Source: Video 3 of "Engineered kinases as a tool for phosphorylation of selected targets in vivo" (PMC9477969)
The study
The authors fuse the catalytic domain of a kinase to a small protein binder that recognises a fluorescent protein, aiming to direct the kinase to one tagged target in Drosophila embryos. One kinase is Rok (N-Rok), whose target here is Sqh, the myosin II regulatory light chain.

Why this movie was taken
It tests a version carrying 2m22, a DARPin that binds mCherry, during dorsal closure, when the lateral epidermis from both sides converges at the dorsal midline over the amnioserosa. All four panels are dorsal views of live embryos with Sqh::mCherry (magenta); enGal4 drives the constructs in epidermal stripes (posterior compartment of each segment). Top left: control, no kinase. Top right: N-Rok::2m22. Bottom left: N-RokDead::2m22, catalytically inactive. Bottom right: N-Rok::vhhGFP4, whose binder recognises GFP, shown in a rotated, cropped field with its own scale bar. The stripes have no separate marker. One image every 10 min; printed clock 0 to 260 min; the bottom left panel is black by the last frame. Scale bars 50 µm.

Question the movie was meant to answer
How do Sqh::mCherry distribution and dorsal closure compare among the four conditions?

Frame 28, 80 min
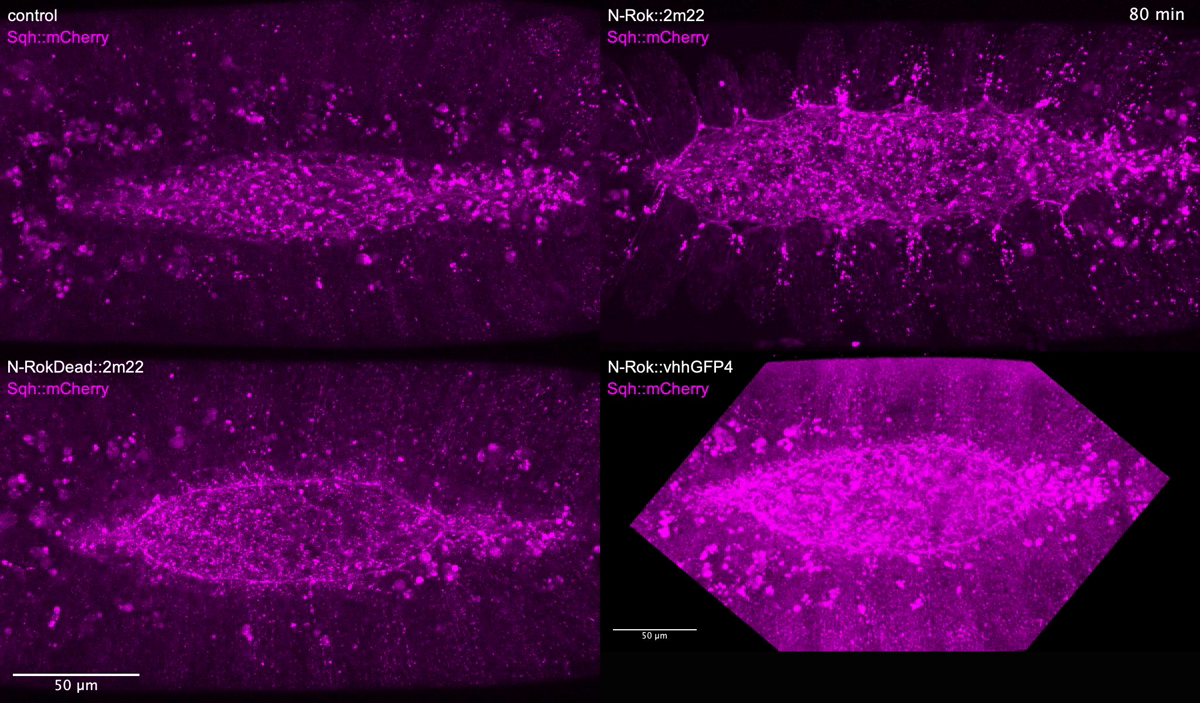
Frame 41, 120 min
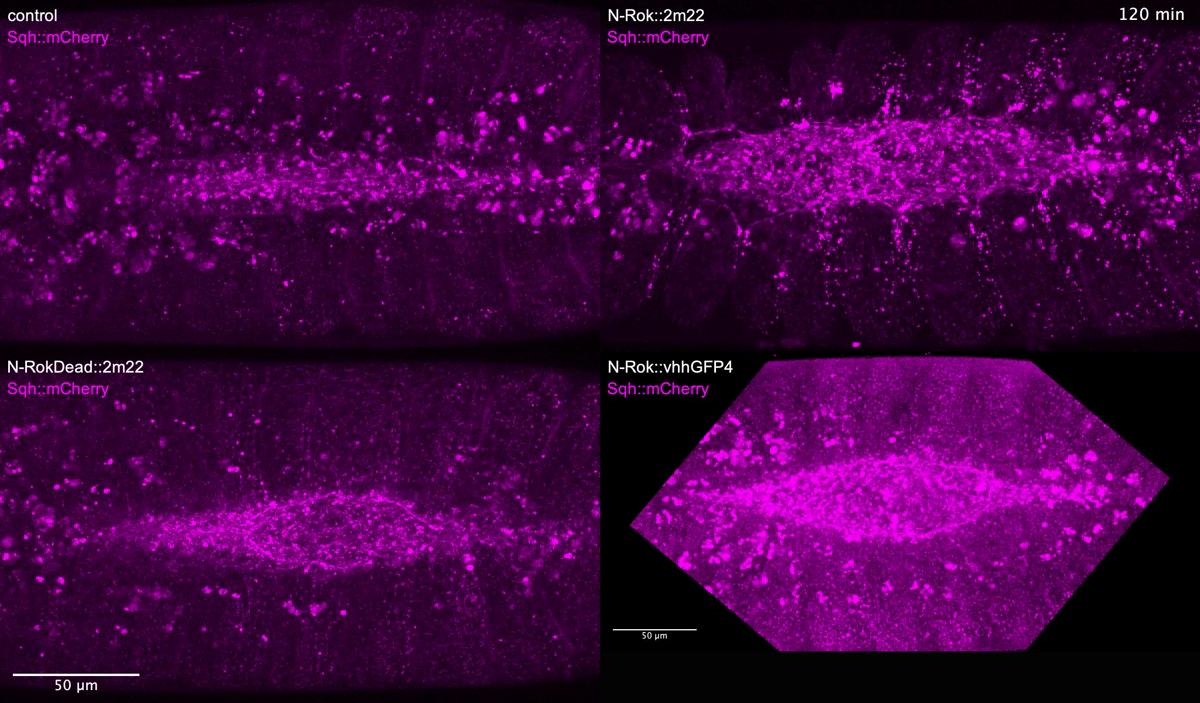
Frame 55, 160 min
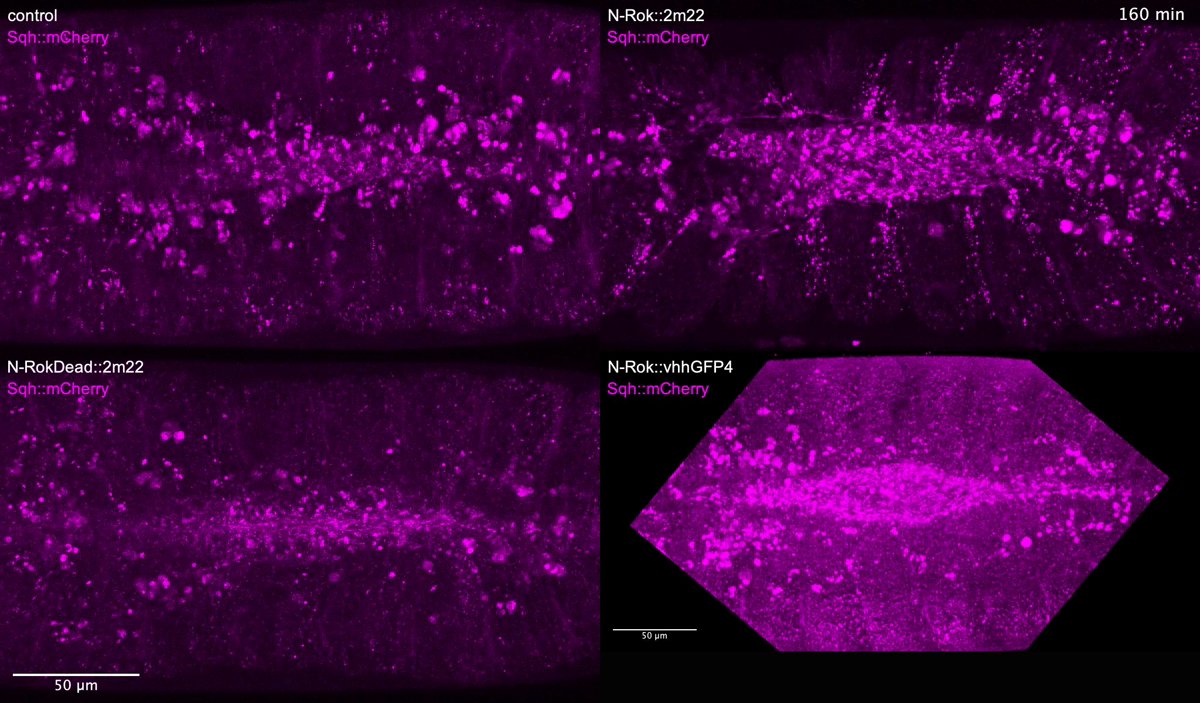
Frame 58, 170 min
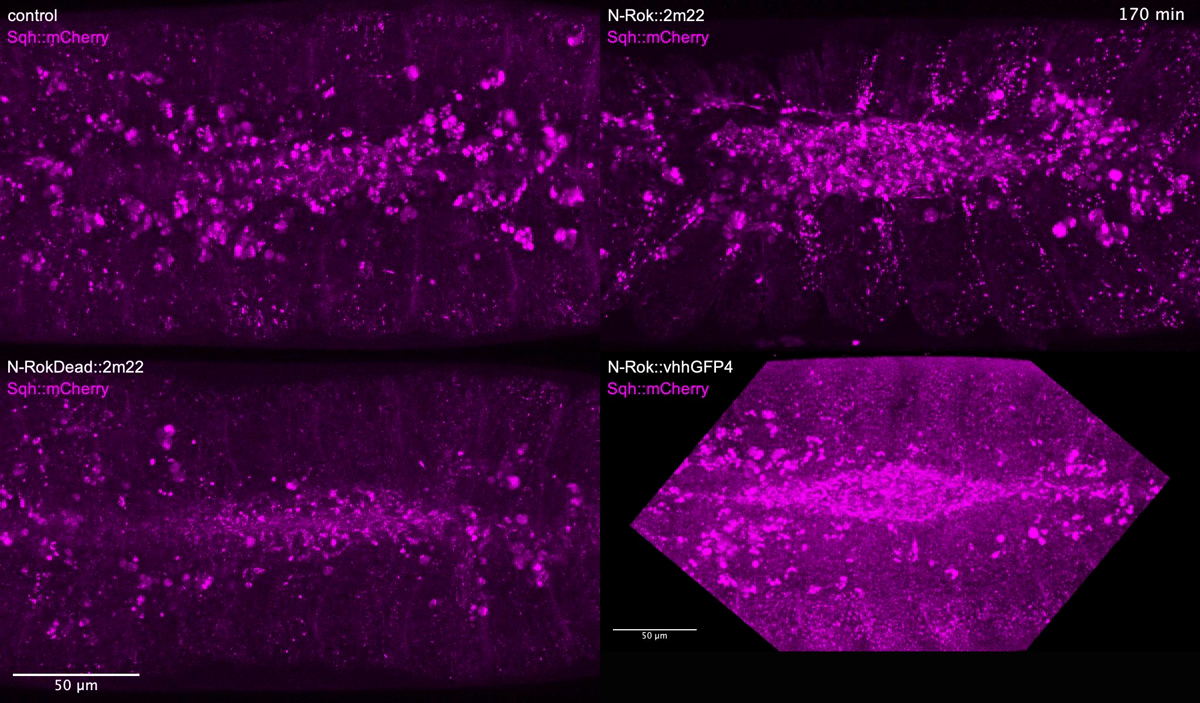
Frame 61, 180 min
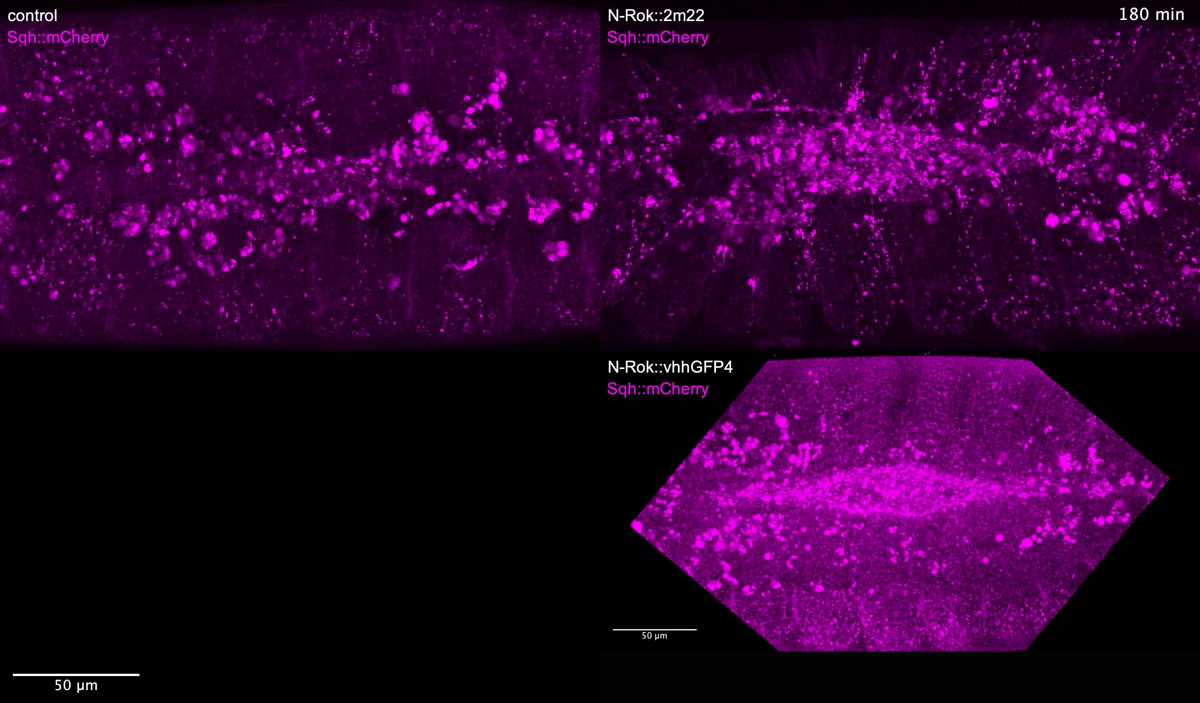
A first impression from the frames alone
Amnioserosa separates from the epidermis at one end before closure stalls. Seen: the opening narrows steadily to about 80 min. Dark pockets then open between the amnioserosa tip and the fronts (90-120 min), the tip draws back, and narrowing almost stops (160-180 min). Known: amnioserosa pull helps draw the epidermis dorsally. Inference: stripe contraction may not stop closure directly. It may overload the amnioserosa-epidermis link until it fails, so the closure defect is partly a loss of adhesion. The break at one end only suggests a weak point, such as the anterior corner where zippering would normally relieve load.

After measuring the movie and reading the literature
Over-contracting epidermal stripes: amnioserosa comes away in front
In four of five filmed fly embryos whose skin stripes carried an active kinase tethered to myosin, the sheet covering the hole in the back came apart from the surrounding skin in what appears to be the front half, and in the embryo studied closely this began as small slits at two notches in the skin edge.

During dorsal closure the amnioserosa contracts while attached all round to the epidermal front. Here active Rok is tethered to myosin in epidermal stripes, which pull the front into notches. The first reader saw the amnioserosa part from the epidermis at one end.

First, what cannot be tested: without membrane, adhesion or death markers, cross-sections or laser cuts, the cause of the break and the exact layer that fails stay open. One timing test went against the reader: mid-hole narrowing had halved, from about 18 to 9 px per 10 min, before the first slit; it did not change as slits opened and fell to about 3.7 after 120 min. The control also slows. The tear may add to the late slowing but does not explain the early one.

The separation itself is seen. Of 90 frames 27 are distinct. A slit appears at 70 min in a notch on the lower flank, is a triangle by 90 min, and is matched on the upper flank. Signal there falls from about 104 to 35 between 80 and 90 min, with the bright front still below it; the fixed window brightens again later. The slits join round the front, the tip draws back roughly 25 um (noisy), and the fronts beside it stop or move outward while the amnioserosa edge moves in. The break starts behind the corner, not at it. The hole later puckers shut. Control and inactive-kinase embryos in the same movie show no pocket.

Across the movies opened, 4 of 5 embryos with tethered active kinase and tagged myosin open in the front half; none of 8 others does. These are chosen examples scored by eye. The exception, N-Rok::dGBP1, distorts the front and closes. Onset in a notch is clear only in this embryo; in Video 4 the break lies between foci and runs through the amnioserosa, and two onsets are unresolved. Some amnioserosa nuclei also express the driver, so an effect inside that tissue is possible.

The paper reports invaginations, abnormal closure and, at worst, dorsal open embryos; the gap is visible but unmarked in Fig. S2. The passages read do not mention tearing; Figs 4, S1 and S3 were not opened. Tearing is well known: septate junction mutants tear late, more often in the anterior half, and integrin or JNK mutants detach. RhoA activation in the same stripes opposes closure, with no tear in the passages read. What is left is a known failure under a new perturbation, with notch onset in one embryo.

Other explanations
1. Amnioserosa attached but sunk out of focus. For: no cross-sections; it is normally internalised late. Against: movies are maximum projections, edges part and the front moves back, controls show no pocket. About 12%; not excluded.
2. Adhesion loss or cell death first, tear secondary. For: enGal4 labels some amnioserosa nuclei; round debris-like cells lie near the break in V4. Against: slits in V3 start at epidermal notches on both flanks; the untethered kinase embryo does not tear. About 30%; untested.
3. Break within marginal amnioserosa cells or stripe epidermis and not at the interface. For: a thin bright strand bridges the slit at 80-100 min; V4 breaks internally. About 35%, compatible with a tear.
4. Mounting. For: the authors say gluing worsens the phenotype. Against: V3, V1 and V5 were not glued. Under 5% as sole cause.
5. Normal slowing of closure, unrelated to the tear. For: the control also slows and the 2m22 rate halves before the slit. About 40% for the slowing; it does not explain the gap.
6. Drift, display or projection artefact. Movies were registered and signal enhanced; local epidermis stays visible beside the pocket. Under 3%.

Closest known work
Nearest: PMC9553006 (passages opened). In septate junction mutants the epidermis tears free from the amnioserosa late in closure, 'more often on the anterior half of the dorsal hole', with a scalloped front and slow or arrested closure. Same: tear, front-half bias, scalloping, slowed closure. Differs: put down to weak adhesion with reduced E-cadherin and normal tension by laser cuts; here the perturbation is kinase tethered to myosin in stripes. It also cites E-cadherin/Armadillo mutants tearing at the front late in closure.
PMC10803605 (passages opened): in hep and mys mutants the amnioserosa detaches, and in mys the epidermis retracts. Same outcome; integrin loss.
PMC9148979 (passages opened): constitutively active RhoA in engrailed stripes locally opposes closure; no tear in the passages read.
PMC4718732 (abstract only): overactive amnioserosa actomyosin with disrupted adherens junctions in crumbs mutants.
Left as new: the tear under a stripe-contraction perturbation, and its onset at two stripe notches in one embryo.

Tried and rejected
Automatic amnioserosa masks became unreliable after ~140 min, and scattered from 100 min at the tip, because bright round cells merge with the sheet. Edge finding before ~40 min failed on the granular amnioserosa; control and dead-kinase widths after ~110 min reflect signal beneath closed epidermis, so late speeds were not compared across panels. Rejected: a start at the canthus; narrowing that stops as the first slit opens; a contraction threshold argued from dGBP1, since it rests on one embryo with no dose or tension measure; notch onset as a general rule, since V4 breaks between foci. Three further searches found nothing closer.

